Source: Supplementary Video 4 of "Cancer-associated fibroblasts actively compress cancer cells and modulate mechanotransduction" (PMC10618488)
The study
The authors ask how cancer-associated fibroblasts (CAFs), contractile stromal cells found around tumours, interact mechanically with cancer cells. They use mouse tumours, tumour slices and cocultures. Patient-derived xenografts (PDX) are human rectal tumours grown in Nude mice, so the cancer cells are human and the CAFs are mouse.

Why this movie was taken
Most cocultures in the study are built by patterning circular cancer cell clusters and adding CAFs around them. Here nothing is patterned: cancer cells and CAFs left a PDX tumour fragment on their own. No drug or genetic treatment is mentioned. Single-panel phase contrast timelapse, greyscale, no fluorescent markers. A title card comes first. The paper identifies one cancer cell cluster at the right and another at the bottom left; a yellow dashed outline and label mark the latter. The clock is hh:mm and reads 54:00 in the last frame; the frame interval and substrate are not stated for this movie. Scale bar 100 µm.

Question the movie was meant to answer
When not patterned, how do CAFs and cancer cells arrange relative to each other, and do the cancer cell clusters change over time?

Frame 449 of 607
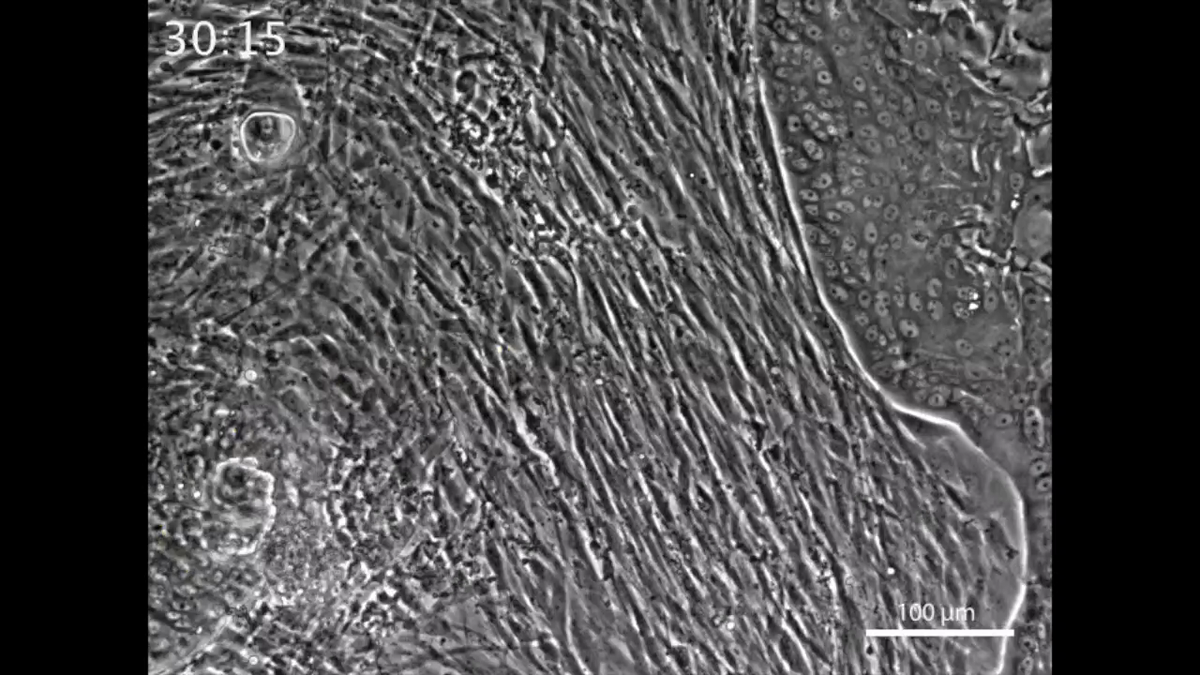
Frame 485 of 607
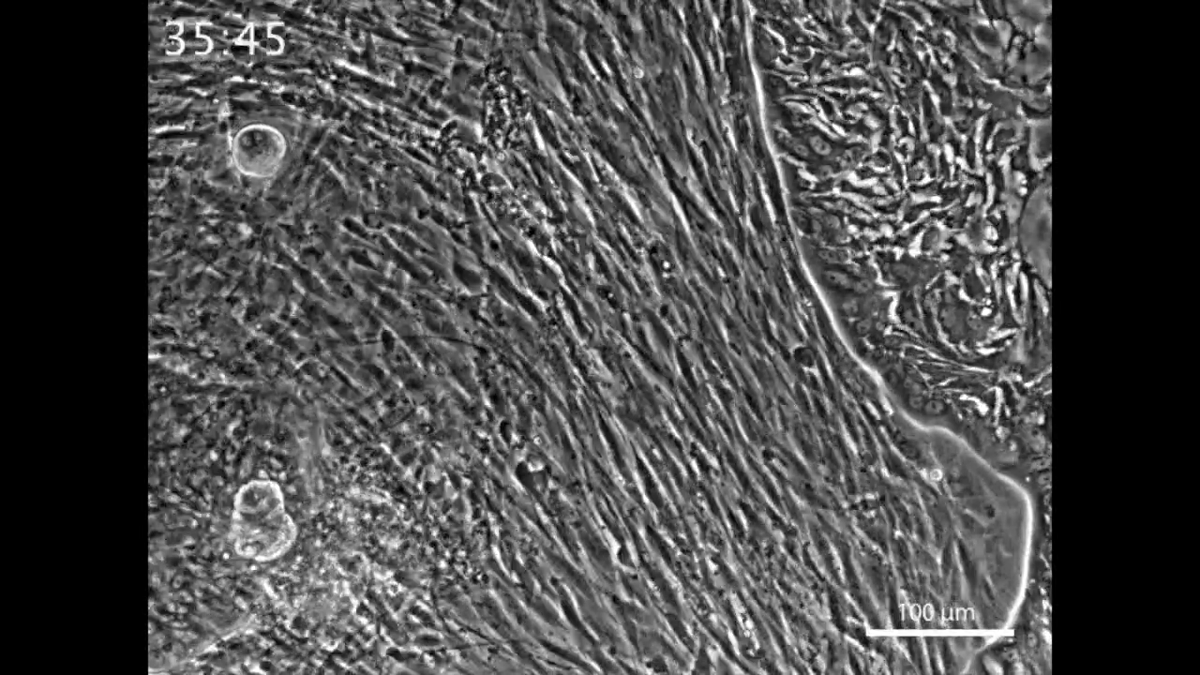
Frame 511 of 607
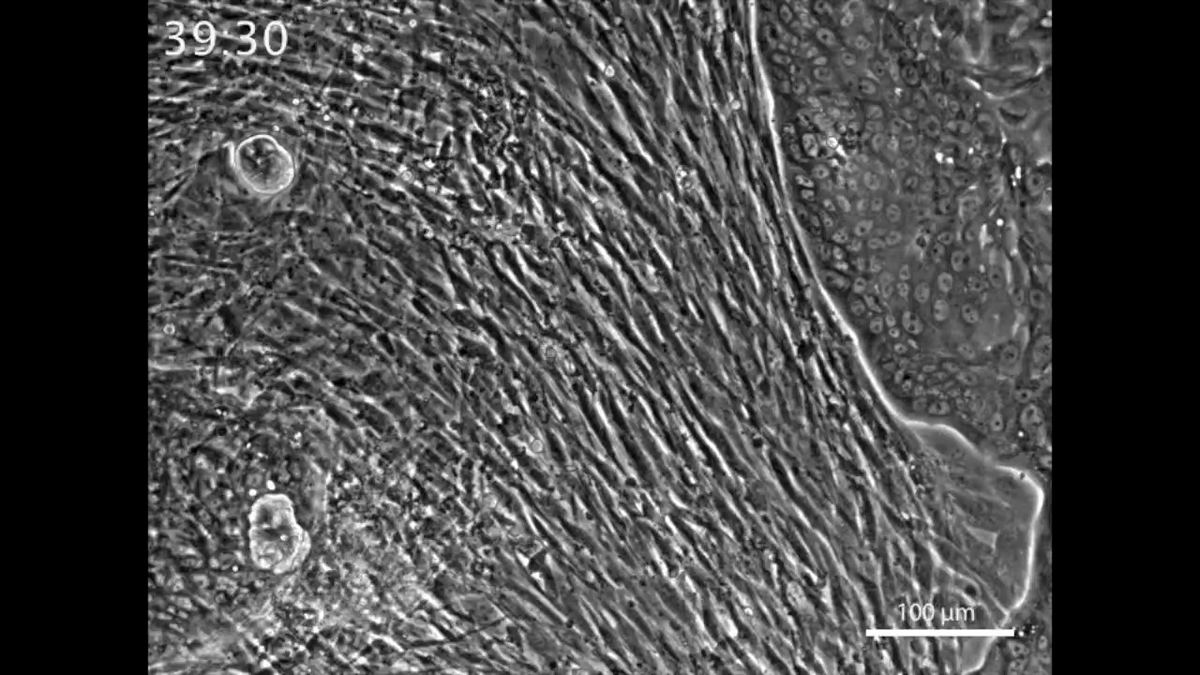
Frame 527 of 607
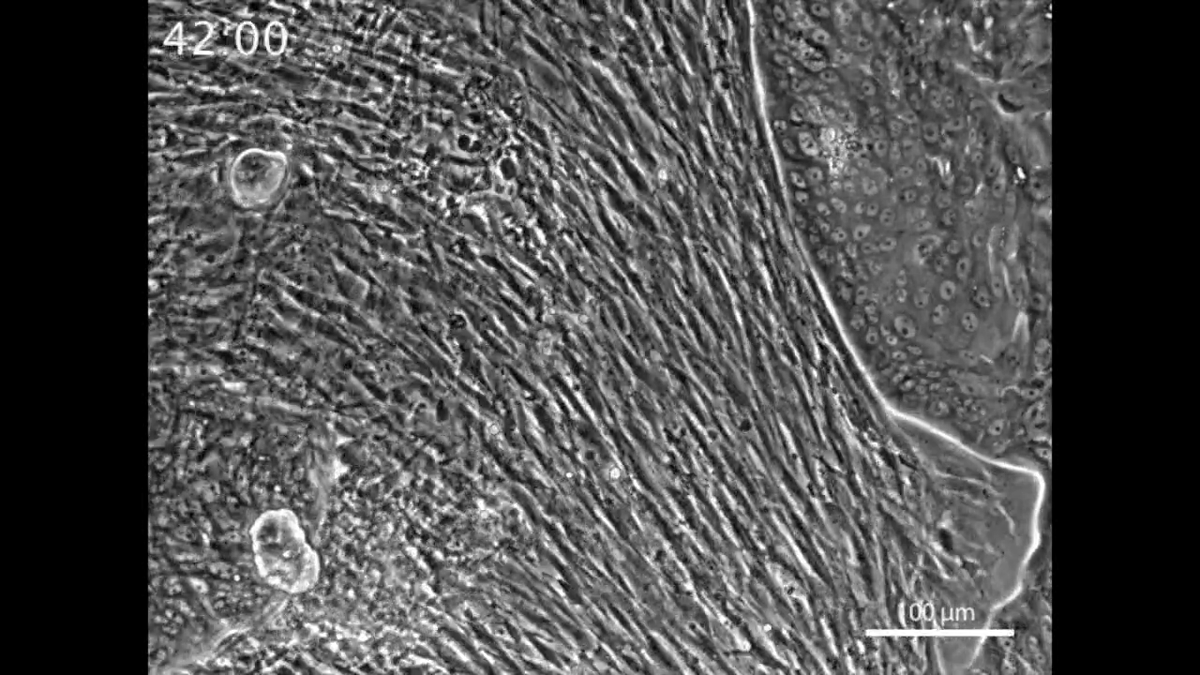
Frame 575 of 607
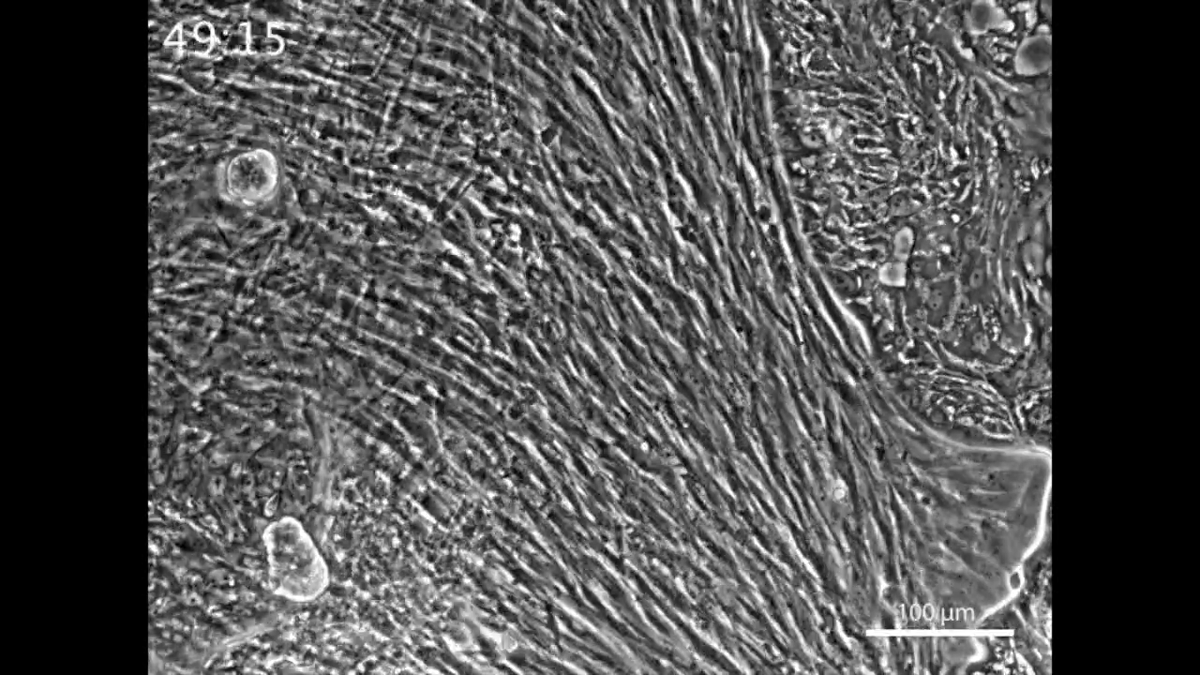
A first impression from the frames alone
Recurrent, partly reversible ridging of the large cancer sheet without an advancing CAF border. The frames show a few bright ridges on the sheet's far side near 22:30. A wide episode follows, filling much of the visible sheet by 35:45 and mostly clearing by 38:15. A second wide episode builds from about 43:15 and persists to 54:00. The CAF border barely moves during the first wide episode, so its visible advance did not trigger it. Clearing within about two hours argues against permanent piling up. Inference: the sheet could be cycling between flat and thickened states through pulsed contraction, transient junction opening, or fluid accumulating and draining below or between cells. The large cluster may thus respond to crowding or stromal load in its interior, whereas the small clusters bud at their edges. Two wide episodes cannot establish a period.

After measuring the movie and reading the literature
Bright mesh comes and goes in cancer sheet
In one flat sheet of human rectal cancer cells beside fibroblasts, a bright mesh, probably widened spaces between cells, spread over about five hours, cleared from most of the visible sheet within about an hour, and later spread again and stayed to the end of the movie.

What is missing comes first. This movie has no z-stack, membrane label, extracellular dye, medium log or CAF-free sheet, so the cause cannot be tested, and the nucleus test was passed only in one patch of the first episode.

What is seen is solid. The large cancer sheet is nearly flat for most of the first day, apart from a small far-edge patch near 22-23 h. From about 30 h a bright mesh spreads through it and peaks at 35-36 h. Between 36:45 and 37:30 the bright fraction falls from 0.25 to 0.016 beside the CAFs and from 0.154 to 0.028 in the middle; the far edge takes until about 40 h. A second mesh builds from about 43-44 h and remains to the end. That makes two episodes and one full clearing, in one sheet. Nearby CAFs show no matching first peak, and cleared and uncleared areas coexist in a frame, so focus, splicing and display scaling are poor explanations. The CAF control is less clean in the second half, where other regions also gain some contrast.

The first reader's far-side start holds for the first episode, with incomplete onset data; the second starts at similar times across the sheet, top first. The CAF border moves little by eye. Divergence stays within about 0.035 during the episodes, but summed to about -0.25 over the preceding 28 h, so slow compaction may have come first.

Are these ridges or gaps? In one patch, 0 of 22 hand-marked nuclei lie on bright mesh at frames 491 and 493 (1 of 22 at 489), darker than nearly all of 1500 shifted layouts; frame 495 fails (P=0.22). An automatic finder disagreed in 4 of 4 frame pairs; it often picked bright fragments, but the hand marks were unblinded. With enlarged views of dark islands, bridges and bright polygons, I put widened spaces between cells at 0.65. Thickened cells with bright halos, at 0.25, predict much the same. Fluid build-up and cell retraction are about equally likely causes of widening.

None of five other movies shows the sequence. Video 3, the only other in phase contrast, has a related network that rises and declines during compression without becoming flat.

The passages read and Supplementary Fig 5d do not describe the event. The nearest paper opened, PMC10656516, shows fluid pressure opening adhesions that later heal in vesicles and cites tissue examples. What remains is a possible new case: an apparently unprovoked, repeated mesh in one carcinoma sheet, with an untested cause.

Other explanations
1. Cells rounding or thickening, junctions intact, bright phase halos between them (about 0.25). For: halos would also avoid nuclei; measured line widths are only about 2-4 um; sheet compaction of about -0.25 beforehand. Against: filled bright polygons with bridges at 489-493. Not excluded.
2. Local contraction (included in the retraction reading): not excluded. A pulse shrinking the visible sheet during the episodes is about 0.03; against it, divergence within about 0.035. Compaction in the preceding day may have set the stage.
3. Domes lifted by fluid beneath (about 0.03). Against: the change is a cell-scale mesh and nuclei stay sharp where it clears.
4. Focus change, splicing or display scaling (about 0.02). Against: CAFs in the same frames show no matching first peak, cleared and uncleared areas coexist, continuous clock.
5. CAFs crawling over or under the sheet (about 0.02). Against: most of the mesh disappears in place in about 45 min.
6. Anything else (about 0.05).
Trigger, a separate question: medium or temperature change acting only on cancer cells, about 0.15-0.2. No log found. Against: onsets spread over an hour or more and different starting regions in the two episodes.

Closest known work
PMC10656516 (opened, passages only) is the nearest: fluid pressure opens many pockets in adhered lipid vesicles, which later collapse and heal. It cites the same kind of event in stretched epithelia (Casares 2015), embryos (Dumortier 2019) and injured zebrafish skin (Kennard 2023); those were not opened. Same: many contacts open together and recover. Different: vesicles under an imposed osmotic shock. What is left as new: an apparently unprovoked, twice-seen mesh in one carcinoma sheet next to CAFs, with one full clearing; that it is fluid-driven is not shown here.
PMC13469578 (not opened, abstract only): persistent spontaneous holes in cell monolayers. PMC11525174 (not opened): rupture of stretched monolayers. PMC6934680 (not opened): fluid pressure in domes and lumens. PMC8396467 (not opened): stretch-induced gaps in endothelium.
PMC10618488 (source, opened in part): same movie, event not described.

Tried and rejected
Automatic nucleus detection went against my reading in 4 of 4 frame pairs; I replaced it with 22 hand-marked nuclei, a change made after seeing the result, so the hand test is weaker than its P value suggests. Frame 495 did not pass. The first clock crop missed the clock; one script failed. Far-side start rejected for the second episode. Whole-sheet contraction during the episodes not supported, but earlier compaction measured. Nine literature searches gave mostly unrelated papers, so absence from print is weakly tested.

